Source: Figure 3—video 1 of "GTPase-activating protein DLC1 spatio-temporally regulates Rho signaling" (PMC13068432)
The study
The authors work with REF52 rat embryo fibroblasts, either wild type or with DLC1 knocked out by CRISPR/Cas9. They use live imaging, biosensors and optogenetics to ask how DLC1, which binds focal adhesions and the plasma membrane, affects Rho signalling and the cytoskeleton.

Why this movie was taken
It is part of the comparison of RhoA activity in the two cell lines while cells spread on fibronectin-coated glass (late spreading). Cells stably express Lifeact-mCherry (F-actin) and RhoA2G, a FRET biosensor specific for RhoA. Top row: wild type, labelled Ctrl; bottom row: DLC1 KO. Left: F-actin in inverted contrast, darker means more signal. Right: RhoA2G emission ratio, colour-coded from about 1.5 (black/purple, low activity) to 2.6 (red/white, high activity). Clock in min:s, 00:20 to 10:00; frames appear to be about 10 s apart (inferred from the frame count). Scale bar 20 µm (the caption prints mm, apparently a typo).

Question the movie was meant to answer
How are RhoA activity and F-actin distributed in spreading cells with and without DLC1, and do they change over time?

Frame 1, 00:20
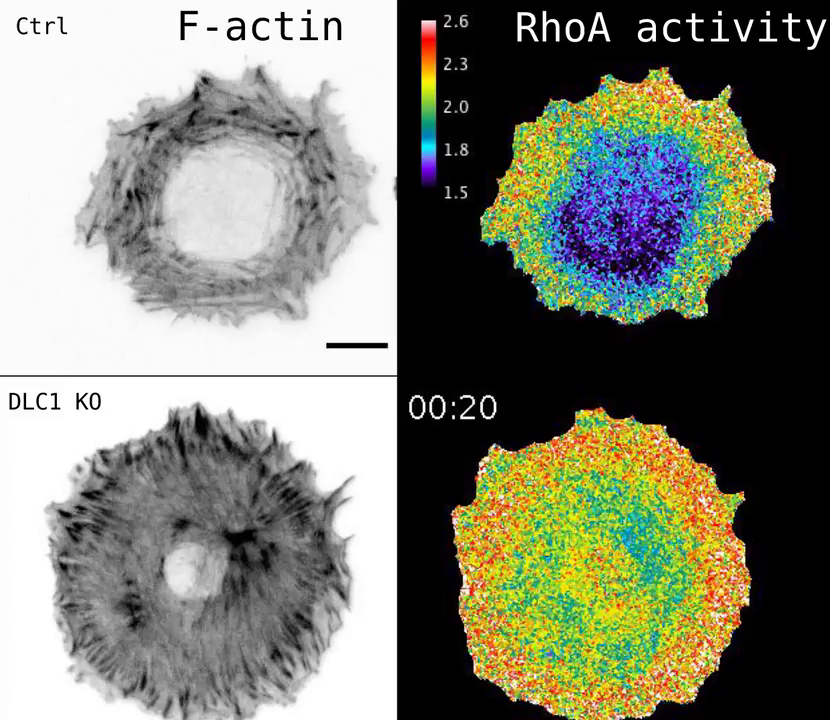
These fibroblasts are flattening onto fibronectin, a process in which integrin adhesions anchor the edge while actin assembles and myosin II tensions it. RhoA sets much of that balance. GEFs load it with GTP, and active RhoA then drives formins and ROCK to build and contract bundles, until GAPs such as DLC1 speed GTP hydrolysis and switch it off. Because DLC1 binds focal adhesions and the plasma membrane, its loss tests whether this local brake determines where RhoA stays active and how actin is arranged.

Both cells are already well spread, with scalloped edges that probably bow inward between adhesion sites. In the control, RhoA activity is zoned: the ratio averages about 2.1 in the outer 5 µm but only about 1.7 in the centre. Its F-actin matches this, with arcs and bundles encircling an actin-poor centre nearly 40 µm wide. The knockout cell's RhoA is active nearly everywhere, about 2.3 at the rim and still near 2.1 centrally. Its actin forms a continuous, largely radial array ending in thick peripheral bundles, with dense foci beside and away from a small actin-poor hole. That hole, about 18 µm across, is nucleus-sized and probably marks the nucleus, although no nuclear marker was imaged. This fits a missing brake, probably acting beyond adhesions too, but it is one cell per genotype, and cause cannot be read from a single frame.

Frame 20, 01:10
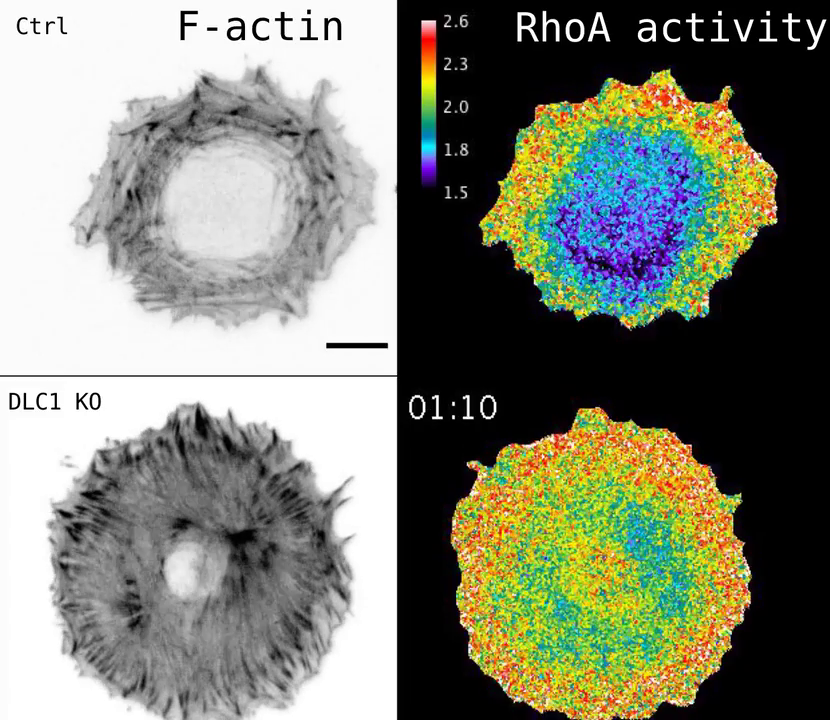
Both cells hold their RhoA and actin patterns over these 50 s, so the difference between them looks like a maintained state rather than a passing pulse. RhoA itself can cycle within seconds to minutes, so a stable pattern probably means GEF loading and GAP-driven hydrolysis are balanced differently in each region. The control keeps its active rim and low centre; the centre's modest rise by 01:10 is comparable to its earlier ups and downs, so it is not yet a trend. Its actin arcs barely move. The knockout stays broadly active, with a persistent, somewhat lower patch beside the centre, and its radial bundles and dense foci also remain.

The clearest event is a small retraction at one corner of the knockout's edge: the thin margin withdraws, leaving a narrow tether and actin-containing remnants. Local contractility probably overcame adhesion there, but RhoA shows no obvious local surge, so the trigger remains unclear.

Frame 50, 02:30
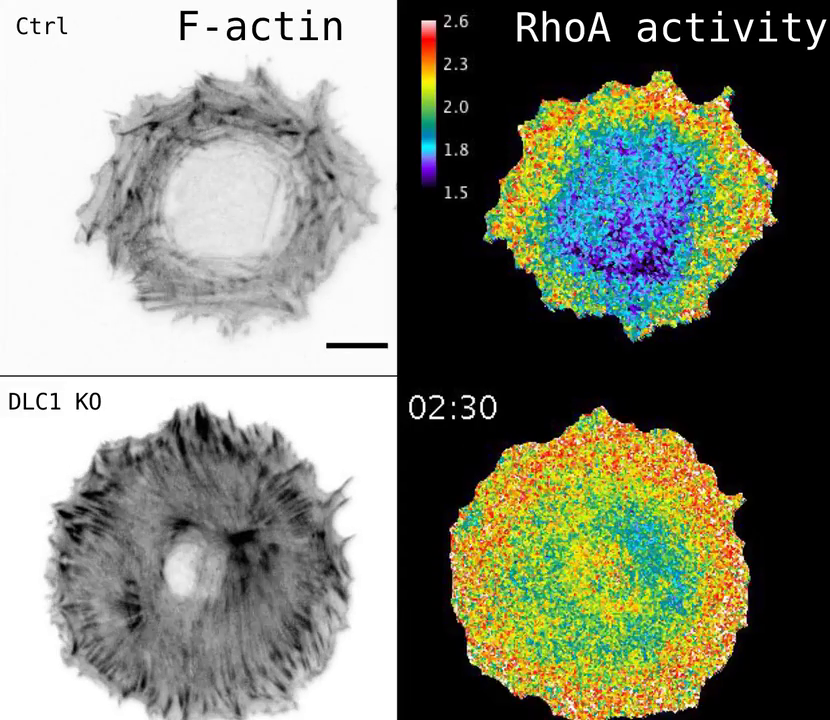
The control cell now pushes out part of its edge where RhoA is relatively low. A small pointed protrusion starts at about 01:30 on its lower margin and advances steadily, by about 4–5 µm at 02:30, or roughly 4 µm per minute. A corridor of low activity, near 1.7, reaches toward it from the centre, and the protrusion itself averages about 2.0, against about 2.1 for the whole rim. This sector was already among the rim's less active parts at 01:10, so lower RhoA may have permitted the advance. The protrusion contains only faint F-actin without thick bundles, which fits a thin, probably Arp2/3-driven extension under little ROCK–myosin tension, though neither was imaged and ratios are noisy in such thin regions.

The knockout finishes its earlier retraction: the tether is drawn in by about 01:50 and its actin remnants fade, leaving a smoother, still RhoA-active edge. Fibres already crossing one side of its actin-poor hole become more distinct, so its clear part looks narrower. A thin straight bundle stands out inside the control's hole, so central actin is organised differently in the two cells. Otherwise, both RhoA patterns hold, supporting a maintained difference.

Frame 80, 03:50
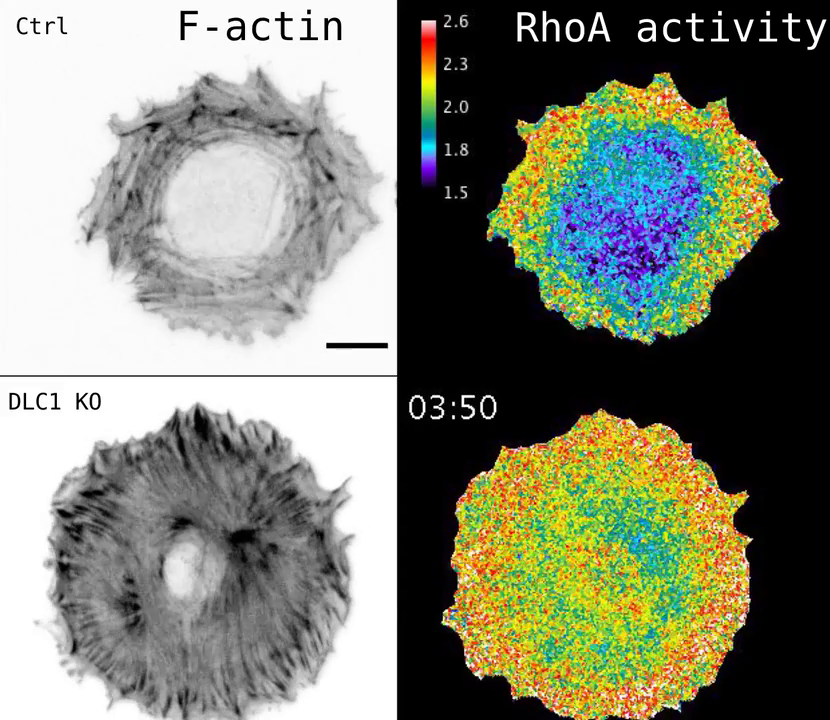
The control cell widens its advancing edge by adding a second protrusion beside the first. From about 02:50 the neighbouring corner pushes out, reaches as far as the first tip by 03:20–03:30, then withdraws by 03:40; by 03:50 the two sites have merged into one broad, scalloped lobe. This second site is more RhoA-active than the first, so low RhoA is not needed to protrude, which weakens my earlier permissive reading. Activity in the newly gained lobe rises only slightly, from about 2.0 to 2.05–2.1, and the low corridor stays behind it. In REF52 cells, RhoA can be shut down during growth-factor-driven protrusion yet stay on when protrusion follows ROCK inhibition [PMC4766498], so either pattern is plausible. F-actin in the lobe stays faint, but a dense actin focus strengthens at its flank, probably a bundle anchored at a growing adhesion. Near the opposite margin, a scallop deepens between two tips, probably because tension is pulling in unanchored membrane.

The knockout cell extends a thin, actin-poor projection of about 3–4 µm from one flank, from about 03:10, and pale margin refills part of the corner it lost earlier. Broad activity, the low patch and radial bundles persist.

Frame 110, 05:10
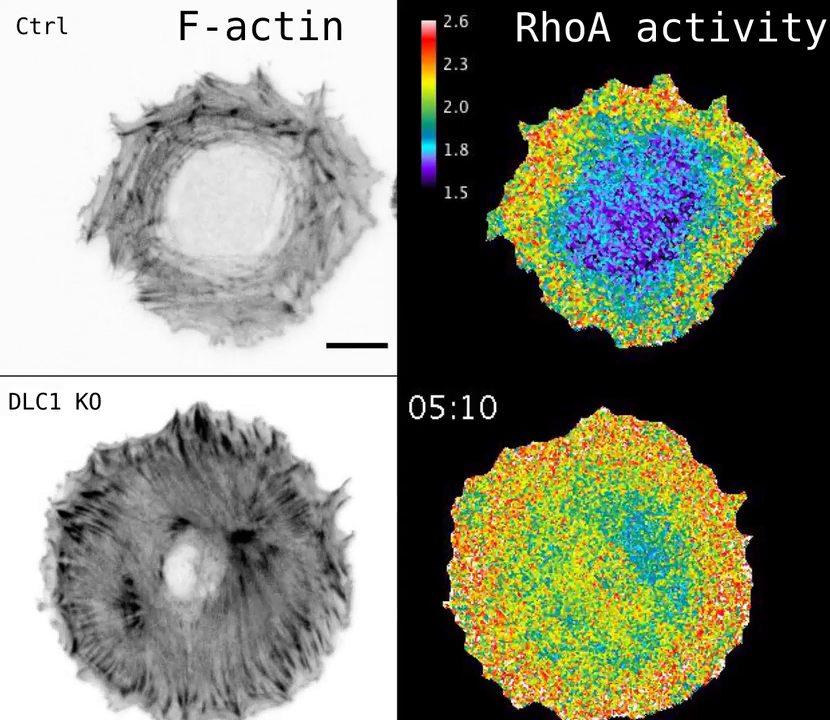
The control cell is consolidating its protrusion: the lower lobe widens and flattens while its tip gains little more than 1 µm. RhoA activity across it is now about 2.1, close to the rest of the rim, so the new edge has taken on the rim's usual state. In REF52 cells, RhoA likewise reappears at the edge when growth-factor-driven protrusion stalls [PMC4766498]. The outer lobe's F-actin stays faint, but actin fills in behind it and the dense focus at its flank has become one of the strongest in the cell, as expected if tension is building on an adhesion there. On the opposite side, the margin draws inward between its tips and deepens the scallops. The thin straight bundle inside the actin-poor centre weakens to about half its earlier contrast but is still present, lying close to the surrounding arcs.

The knockout cell takes up its small projection: the spike thins and shortens while the adjoining margin creeps forward. Its dense actin array on that flank grows to roughly twice its 02:30 area. The low-RhoA patch lies beside and partly over another dense focus next to the hole, whereas the control's low zone matches its actin-poor centre. Dense F-actin therefore need not mark high RhoA; bundles may outlast the signal that built them, although local thickness could affect the ratio.

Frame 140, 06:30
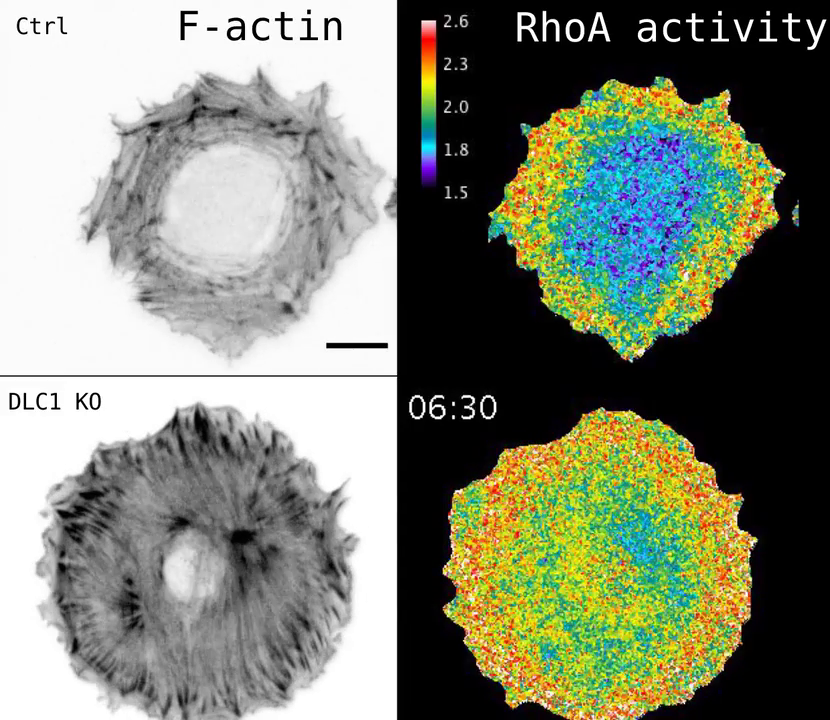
The control cell pushes its lower lobe outward again: the flattened front advances slowly to about 06:10, then draws to a point by 06:30, roughly 4 µm beyond its position at 05:10. RhoA in the lobe stays near 2.05–2.1 while its outer F-actin remains faint. Active RhoA therefore coexists with extension here, perhaps because Rac–Arp2/3 assembly (not imaged) outpaces contraction, or because RhoA-driven formins contribute. On the opposite side, membrane continues to withdraw around one corner, leaving a thin tip that is probably held by an adhesion. The centre holds near 1.72–1.75 until 06:20 and is up to about 1.78 at 06:30, too brief a change to interpret yet. Along the side margin, a neighbouring cell's edge comes into view and closes on one of the control's tips.

The knockout cell extends small, actin-poor points along one flank, moving parts of that margin out by 1–2 µm. The dense actin array on that side keeps the size it gained earlier, and the focus beside the hole also persists next to its low-RhoA patch. The internal bundles are thus stable while only the thin edge remodels.

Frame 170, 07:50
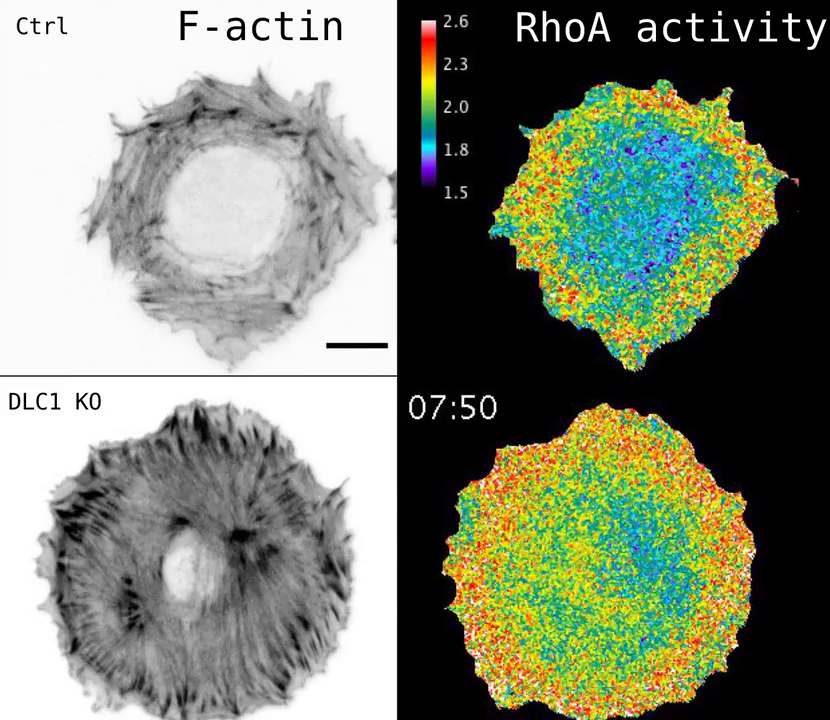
The control cell's low-activity zone becomes less deep. Its centre climbs from about 1.72 at 06:20 to 1.83 by 07:00 and 1.85 by 07:30, and stays there at 07:50, with a lower crescent along one side. The rim does not rise with it, so the contrast between zones narrows from about 0.4 to under 0.3. GTP loading there has probably gained on hydrolysis, or the balance of other GAPs has changed. Meanwhile the actin-poor centre enlarges by several per cent as surrounding arcs recede.

The lower lobe advances about another 3 µm, but not smoothly. Its tip stalls and slips back about 1 µm by 07:20, when lobe activity briefly dips by about 0.05, and both recover by 07:40. One such dip in thin cytoplasm is weak evidence, but it does not link low RhoA to advance. A curved actin band forms at the lobe's base, probably an arc gathered from the new edge's actin. The neighbouring cell's edge has come very close to one of the control's tips.

The knockout cell's actin-poor hole lengthens rather than closing, while fibres cross one flank. If it marks the nucleus, aligned bundles may be shaping it; elsewhere, actin-cap cables control nuclear shape [PMC5974301]. The focus beside the hole shrinks slightly, and the low-RhoA patch there persists. Activity elsewhere remains broad and the rim barely moves.

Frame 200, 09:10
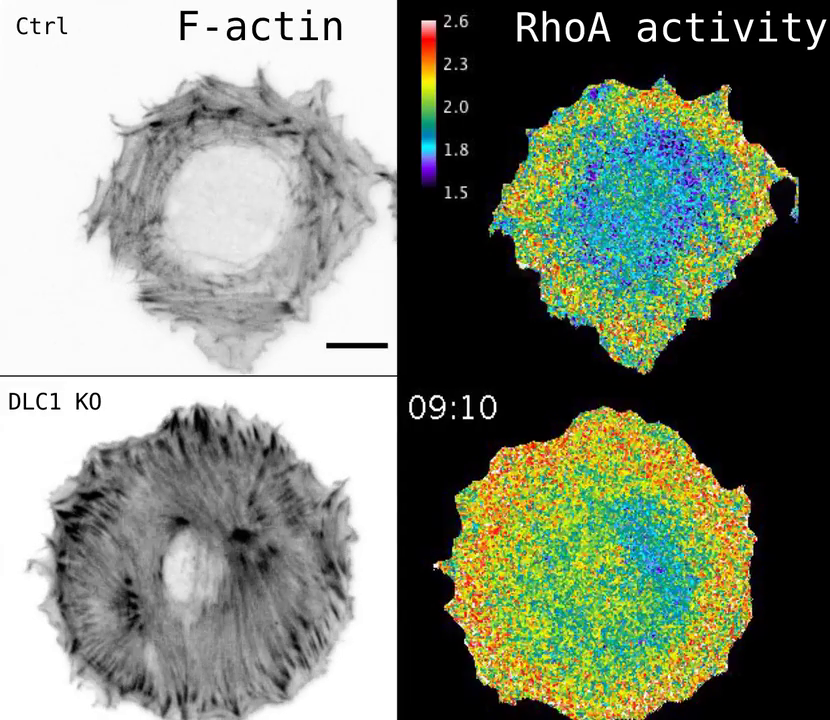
The control cell meets its neighbour. The gap at one tip closes at about 08:00–08:10, and by 08:50–09:10 dense F-actin marks the junction, mostly on the neighbour's side. A new contact may be assembling and bearing tension, though no adhesion protein was imaged. RhoA activity in the control's edge beside it stays near 2.15–2.2, so contact does not set off a visible RhoA pulse there.

The control's shallower zoning lasts. Centre and rim dip together by about 0.05 around 08:20, as if the whole cell's GEF–GAP balance drifted briefly, but by 09:10 the centre is back at 1.85. The lowest values now trace the border of the actin-poor centre, with an interior about 0.05 higher, so low RhoA does not simply mirror missing F-actin. Finer pixel noise from 08:00 makes the centre look darker than its average. The lobe holds near 2.1 and rises to about 2.15 at 08:50–09:00 as its tip shifts sideways with only about 1 µm of advance, so activity and advance are not tightly coupled here.

The knockout cell extends a spike about 3 µm from one flank, clear by 08:30 and retained. Broad activity, the off-centre low patch and radial bundles persist, while fibres crossing the lengthened hole remain distinct.

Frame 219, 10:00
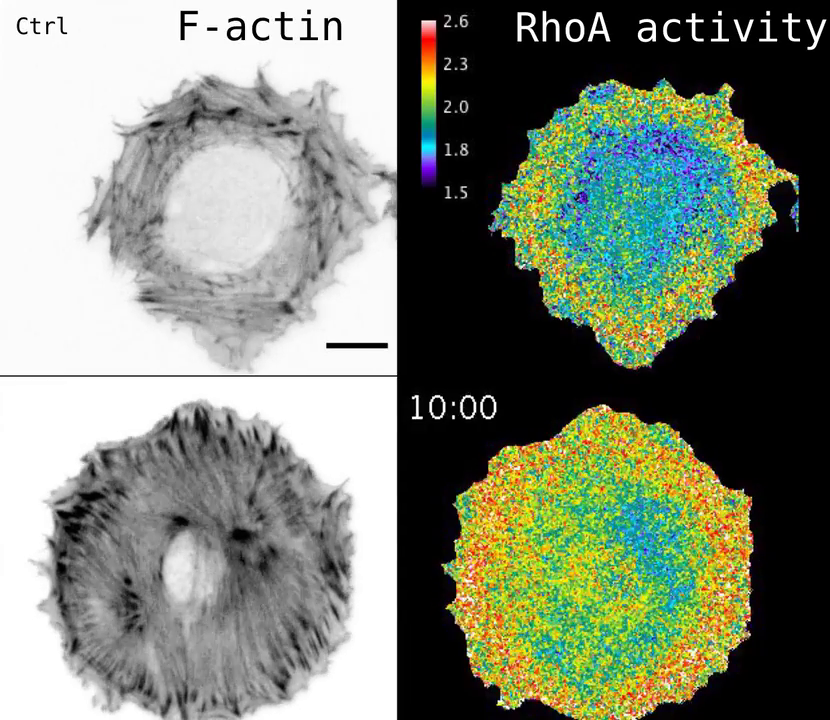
The control cell stops advancing its lower lobe and pulls in its tip by roughly 1.5 µm. A sharp corner persists until 09:50 and is rounded off by 10:00, as if a small adhesion let go or the membrane was drawn in. RhoA activity in the lobe stays near 2.1–2.15 with no clear surge beforehand, so this withdrawal, like the earlier advance, is not explained by local RhoA level alone. The contact with the neighbouring cell holds. The centre ends at about 1.87, the least deep of the movie, with the lowest values still along the border of the actin-poor region.

The knockout cell gradually shortens the flank spike it had kept until 09:10, by about 3 µm, so that protrusion was transient. Its higher rim, off-centre low patch and radial bundles persist.

Over ten minutes, both cells keep spreading slightly, by 4–5% in visible area, and keep distinct patterns. The control's rim-to-centre difference nevertheless halves, from about 0.46 to 0.24, and its actin-poor centre enlarges by about a fifth. Broad RhoA activity does not collapse the knockout, probably because adhesions bear the tension. This agrees with DLC1 limiting RhoA during spreading, but one cell per genotype cannot establish it.

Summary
Spreading fibroblasts hold their edge with integrin adhesions while RhoA, loaded by GEFs and switched off by GAPs such as DLC1, drives formins and ROCK–myosin to build and tension actin bundles.

The control cell kept RhoA activity zoned, with a rim averaging about 2.1 around a lower centre surrounded by actin arcs. The centre stayed near 1.7–1.75 until 06:20, rose to about 1.85 by 07:30, dipped briefly at 08:20 and ended at 1.87, so the rim-to-centre difference halved. The actin-poor centre enlarged by about a fifth. The cell extended a lower lobe about 15 µm from 01:30, with faint outer F-actin, a dense focus at its flank and later a curved band at its base. RhoA activity there rose modestly, from about 2.0 to 2.1. One edge tip met a neighbouring cell at about 08:00.

The knockout cell kept RhoA broadly active, about 2.2–2.3 at the rim and 2.0–2.1 inside, with one off-centre lower patch. Its radial bundles persisted while an edge corner retracted (by 01:50), short spikes came and went, and its probably nuclear actin-poor hole lengthened. Both cells gained 4–5% in visible area; neither collapsed, probably because adhesions bore the tension.

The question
The movie answers partly. In the control, active RhoA is largely peripheral and F-actin forms arcs around a large actin-poor centre. Without DLC1, RhoA is active across most of the cell and F-actin is radial and fills the centre, with thick peripheral bundles and dense foci. The frames at 00:20, 02:30 and 05:10 show this best. In another pair from the same study, the control again has an actin-poor interior and the knockout a filled one, but there the knockout shows concentric arcs, so arcs versus radial bundles may vary between cells.

Both signals change over time. Most changes are local fluctuation and edge remodelling, but the control's centre becomes lastingly more active after 06:20, while both rims and the knockout's interior decline slightly. The difference between cells narrows without disappearing. This agrees with DLC1 restricting RhoA, but one cell per genotype, without rescue, cannot show causation or typical behaviour.

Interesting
1. The two cells relate RhoA to actin differently. The control's actin-poor centre has low activity, whereas the knockout's low patch lies beside and partly over a dense focus. Bundles may outlast the signal that built them. The overlap is fairly clear; its meaning is uncertain, since thickness may affect ratios. Test: a non-binding sensor control, a volume marker and ROCK inhibition.

2. The control's lower edge protruded from two neighbouring sites, one with lower and one with higher RhoA, and kept extending after activity reached the rim's level. RhoA may re-engage as adhesions mature, or support protrusion through formins. The sequence is moderately certain, but it is one lobe. Test: image RhoA, Rac1 and paxillin together, then inhibit formins or Arp2/3.

3. A control edge tip joins a neighbouring cell from about 08:00, and dense F-actin then gathers at the junction without a visible rise in RhoA in the adjacent edge. The contact may assemble actin using activity already present. The contact is fairly clear, but the neighbour is cropped, so its own RhoA is largely unseen. Test: wider fields with cadherin and membrane markers.

